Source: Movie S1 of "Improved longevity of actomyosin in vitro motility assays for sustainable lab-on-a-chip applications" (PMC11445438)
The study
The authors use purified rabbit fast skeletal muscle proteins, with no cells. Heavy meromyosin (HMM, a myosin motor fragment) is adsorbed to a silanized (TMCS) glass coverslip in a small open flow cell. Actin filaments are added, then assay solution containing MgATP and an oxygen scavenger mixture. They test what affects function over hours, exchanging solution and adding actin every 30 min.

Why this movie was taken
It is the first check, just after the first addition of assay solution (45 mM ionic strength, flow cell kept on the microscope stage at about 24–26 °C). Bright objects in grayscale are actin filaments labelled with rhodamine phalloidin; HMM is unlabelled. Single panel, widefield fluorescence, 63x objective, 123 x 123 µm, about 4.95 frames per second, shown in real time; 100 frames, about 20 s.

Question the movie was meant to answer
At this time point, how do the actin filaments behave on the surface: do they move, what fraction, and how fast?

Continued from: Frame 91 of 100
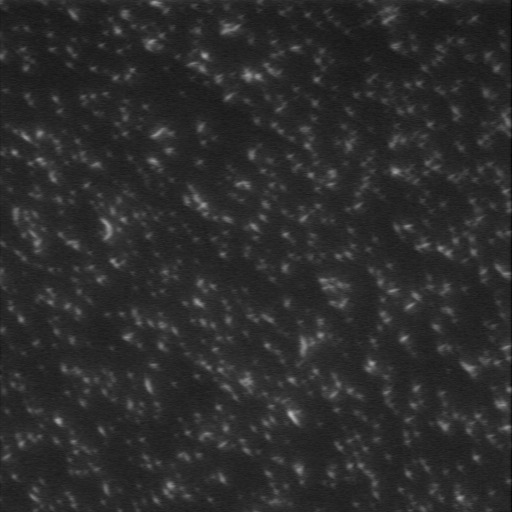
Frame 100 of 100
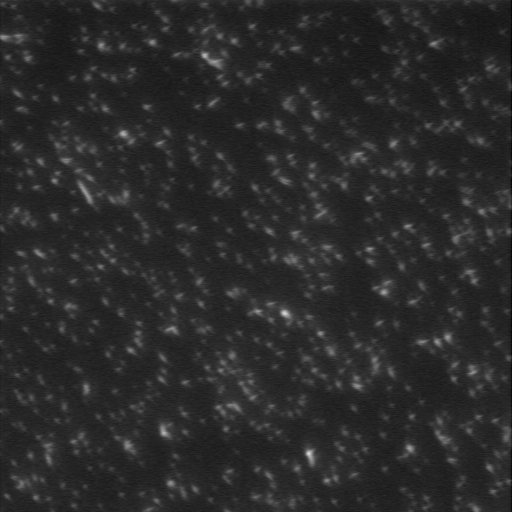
The heads still drive most traceable actin when the movie ends, while stopping remains local. The formerly C-shaped filament straightens along its new heading and covers about 10 µm (5–6 µm/s). The descending filament averages a similar speed, then bunches over the last 0.4 s where a short piece already lay. The rising filament forks, turns leftward and draws up into a bright spot after netting about 9 µm. A snagged front with heads pushing the rear would explain both, though overlap or a sharp turn could too.

Near the right edge, a long curved filament, or two in line, separates; one piece then holds position for about 1 s. Actin sliding in from below merges with the fixed upper-field spot, which brightens, and a rod then extends from it and lingers, probably a neighbour crossing or catching there. The low-left spot goes dim after roughly 5 s of holding, so that attachment was neither brief nor permanent.

Moving pieces of all lengths still average about 4.8 µm/s, as at the start, so the motors show no general slowing within 20 s. About one piece in seven holds position throughout this last interval. At this time point the surface supports fast sliding with a held minority, probably tethered by rigor-like heads.

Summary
Surface-bound HMM heads hydrolyse MgATP and pull on actin in repeated cycles of attachment, power stroke and detachment, so the actin slides over the fixed motors. Sliding was clear by 0.8 s (frame 5). Over all pieces, every direction was equally common, as expected if each filament follows its own polarity and flow plays no part. Moving pieces averaged about 4.8 µm/s, the same in each quarter of the movie, so nothing suggests the motors were tiring within 20 s. Long filaments were faster (about 6 µm/s) than the dimmest, shortest pieces (about 4.4 µm/s). Filaments steered by bending their fronts onto new headings, probably as new heads captured the tip. From about 2 s, they met, crossed and separated, usually without lasting arrest. Some bunched into bright spots and later slid away; one did so twice, held about 1.8 s (frames 22–30) and 1.2 s (frames 40–46), probably through temporary tethering and buckling. About a fifth to a quarter of pieces were held at any moment, mostly short ones, and roughly 40 of 660, including the upper-field spot, stayed put for all 20 s, probably held by rigor-like heads.

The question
Largely answered. Most filaments move, clearly by frame 5 and still at frame 100. Typical speed is 4.8 µm/s with a spread of about 0.9; my earlier 5–7 µm/s fits the long, bright filaments I favoured. Related HMM assays at 25–27 °C averaged 5.1–5.8 or 8.4 µm/s, depending on motor density (PMC7948409). Over 0.6 s about 24% of resolvable pieces hold position, so about three quarters are moving or at least not held. The exact fraction remains uncertain, because crowded pieces cannot all be followed and some fixed specks may not be filaments. This is within the range for similar TMCS surfaces, where 57–66% of filaments moved before damaged heads were removed and about 90% after (PMC6494787). Measured the same way, the authors' 4 h and 8 h movies give faster sliding (about 6.6 and 5.9 µm/s) and fewer held pieces (7% and 14%), so this first check is not the surface at its best. Those differences could come from actin length, trapped damaged heads or temperature; the movies do not say which. The time points rest on file order.

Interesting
First, arrests last from about a second to the whole movie: of pieces present at the start, about 13% are still in place after 2 s, 10% after 4 s, 7% after 10 s and 6% at the end. One spot low on the left was held about 5 s. This suggests a range of attachments, from weak tethers to lasting rigor-like heads, more than two clean classes. Confidence is moderate, since crossing filaments can hide or mimic a held piece. Measuring dwell times with sparse actin, before and after blocking inactive heads with unlabelled actin, would test it.

Second, sliding filaments can bunch and reopen with their total fluorescence nearly unchanged (frames 36–49), as expected if heads behind a snagged front buckle one filament. In another case (frames 78–91) a strand bunched on a piece held since the start, so overlap also contributes. I moderately favour buckling in the first case. Two-colour actin would decide.

Third, bright clusters and the right-edge brush splayed into several moving filaments (frames 17–40), and two strands ran in parallel and then parted (frames 72–78). Motors may sort loosely aligned filaments by polarity, or break them. I moderately favour sorting. Polarity-marked filaments, and length distributions over time with and without ATP, would separate these.

